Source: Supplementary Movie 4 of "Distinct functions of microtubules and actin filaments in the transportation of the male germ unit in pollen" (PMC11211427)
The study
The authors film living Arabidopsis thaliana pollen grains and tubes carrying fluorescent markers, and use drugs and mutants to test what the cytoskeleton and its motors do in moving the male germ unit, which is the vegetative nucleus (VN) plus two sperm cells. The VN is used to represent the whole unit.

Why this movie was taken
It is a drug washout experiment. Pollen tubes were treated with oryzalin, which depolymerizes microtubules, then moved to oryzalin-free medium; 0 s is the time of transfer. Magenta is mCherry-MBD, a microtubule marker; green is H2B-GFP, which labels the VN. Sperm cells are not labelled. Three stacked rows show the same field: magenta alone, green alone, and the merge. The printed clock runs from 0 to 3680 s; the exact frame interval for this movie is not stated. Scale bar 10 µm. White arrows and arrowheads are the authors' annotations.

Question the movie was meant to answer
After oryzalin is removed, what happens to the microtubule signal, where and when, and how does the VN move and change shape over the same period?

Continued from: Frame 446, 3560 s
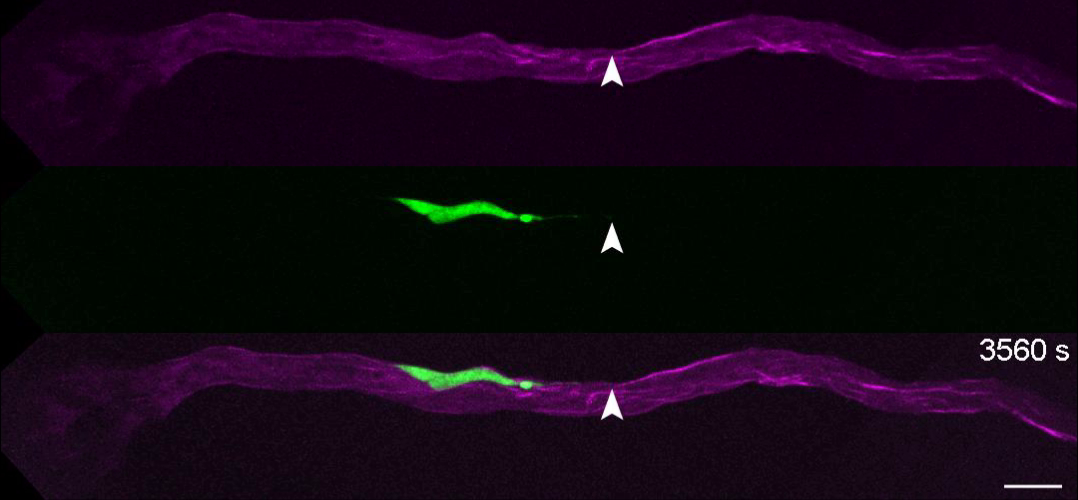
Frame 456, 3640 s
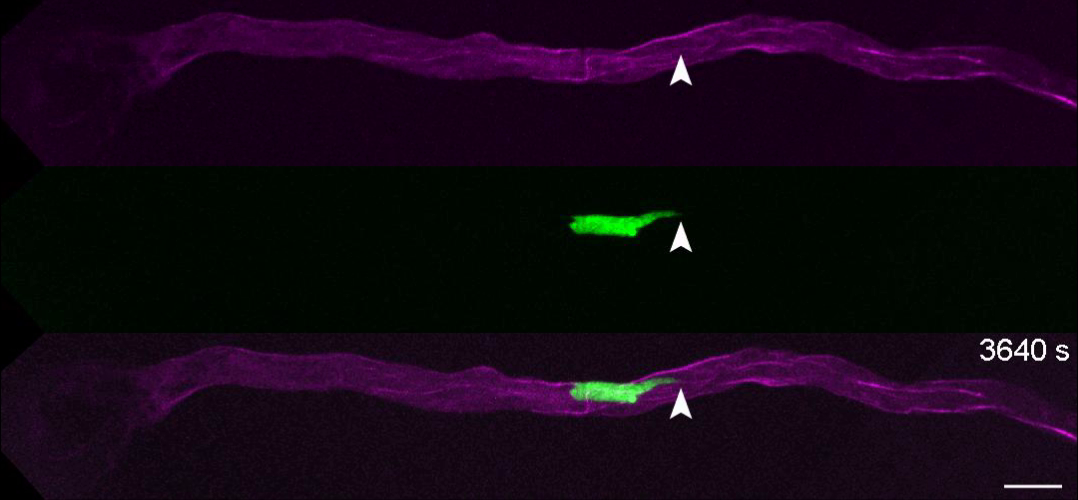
The VN now lies entirely beyond the former swollen tip, inside the rebuilt microtubule array, and is shortening as its rear catches up with its front. The rear advances about 20 µm by 3600 s (roughly 30 µm/min) and another 11 µm by 3640 s, while the leading end (arrowhead) gains about 11 µm, then only 1–2 µm. Length therefore falls from about 37 to 19 µm. The front's motor pull has probably weakened or met resistance, while stored tension or additional attachments bring the body forward.

The fine thread becomes a thicker process as nuclear material fills it. It runs beside a bright cortical mCherry-MBD bundle, the closest match so far between the VN's path and a distinct microtubule track, although actomyosin remains possible. The bead is no longer leading; a bump on the body's front corner may be its remnant. A hooked microtubule becomes a transverse line in roughly the same place as the VN arrives over it, so not every nearby filament is an aligned track.

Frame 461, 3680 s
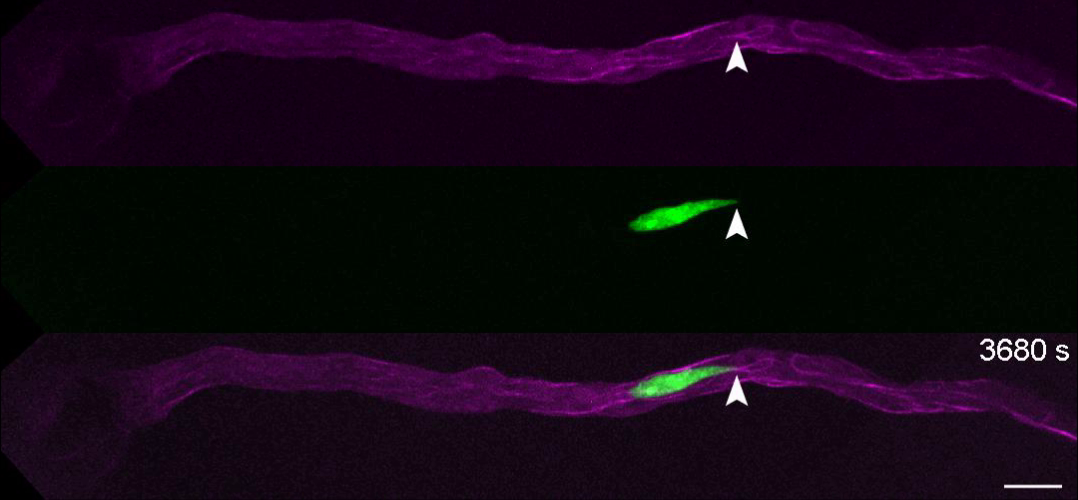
The VN now travels through the rebuilt microtubule array as one unit. Its leading tip (arrowhead) and its rear each advance about 10 µm in 40 s (roughly 15 µm/min), so its length stays near 19 µm. The front's pause at 3640 s was therefore brief. The nucleus smooths from a blunt body with a thin process into a tapered spindle, and the corner bump is gone, as expected if pull and drag are now spread along it.

The pointed tip meets a bright mCherry-MBD filament where several converge, and a cortical bundle flanks the body, the best match yet between nucleus and track. The transverse line behind the VN has given way to an oblique filament, either reoriented or replaced. Far behind it, a straight filament about 8 µm long, first distinct at 3640 s, lines the cortex where the tube leaves the grain, a part the VN has already left.

Over the movie, microtubules returned first behind the tip and then back to the former swollen tip, with only sparse filaments in the older shank, while the VN made repeated failed entries before sustained transport. That order supports microtubule-dependent pulling or stabilization, probably by a motor, but without actin labelling this one tube cannot exclude actomyosin or streaming.

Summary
A pollen tube grows at its tip while carrying the male germ unit forward. At 0 s this cell has a long tube but no visible microtubule array, and its VN sits near the grain. Without a visible array the VN is not immobile: it enters the tube base by 200 s and again by 1320 s, but returns to the grain by 560 and 1720 s. It is apparently moved both ways, probably by actomyosin or the streaming it drives.

mCherry-MBD first marks a cortical focus behind the growing tip at 560 s, then filaments by 960 s and lengthwise bundles by 2200 s. From 2680 s the VN makes stronger but still reversible entries, led by a bead on a thread or by other fine processes. After 3360 s, one very long process leads it into the tube. From 3480 to 3680 s its rear advances about 64 µm (roughly 19 µm/min), while the nucleus stretches to 47 µm, shortens to 19 µm and becomes a spindle inside the rebuilt array.

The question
Partly answered. The microtubule course is clear: diffuse signal at 0 s, a subapical focus at 560 s, short polymer near the moving tip through 1480 s, and long bundles by 2200–2680 s. Sparse filaments reach the former swollen tip from about 1040 s and are plain there by 2680 s. The older shank stays mostly diffuse, with a cortical line at 3040–3240 s and a short filament at its base from 3640 s. The VN changes from compact or ragged, with back-and-forth movement (0–3360 s), to stretched and threadlike (3440–3560 s), then to a tapered spindle moving forward (3680 s). Sustained transport therefore follows microtubule recovery, and at 3640–3680 s the VN lies along filaments. In other work, disrupting microtubules slows sperm transport (PMC7921805). Causation here remains open: the decisive pull begins where the array is faint, actin is unlabelled, and this is one tube.

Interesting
First, microtubules recover behind the tip before the older shank, and new polymer follows the advancing apex. In tobacco pollen tubes the subapical region holds short, dynamic microtubules and possible cortical nucleation sites (PMC4322846). The pattern is clear in this tube, the mechanism uncertain. Imaging γ-tubulin and EB1 during washout would test it.

Second, the VN is led by fine processes up to tens of micrometres long and repeatedly recoils. Its bright bead is present from 280 s and becomes a tethered lobe. An untreated tube from the same study shows a similar bead and threads, so they are not products of the drug. Force is probably applied at small envelope sites against an opposing pull or drag. I am fairly confident of local pulling, but not of the motor. In the companion washout with BTB-1, a KIF18A kinesin inhibitor (PMC7214149), a VN still entered the tube but stretched to about 80 µm, so entry there did not need a BTB-1-sensitive motor, while keeping the nucleus compact might. Envelope and actin markers, laser cutting of the thread, and washout in LINC-complex, kinesin or myosin mutants could identify it.

Third, the tip adds about 78 µm by 2680 s with the VN left behind, so growth needs neither a nearby nucleus nor a visible array; tubes whose nuclei stay in the grain also grow normally (PMC8062503). Growth slows from about 2.3 to 1.4 µm/min by 1500–1700 s. It then probably changes little: the apparent stall near 3000–3280 s is a focus effect, and the average from 2200 to 3480 s is at least 1.3 µm/min. An untreated tube in the same study grows at about 1.4 µm/min. Whether the early slowing comes from ageing, phototoxicity or microtubule return would need untreated and continuously oryzalin-treated tubes under equal illumination.

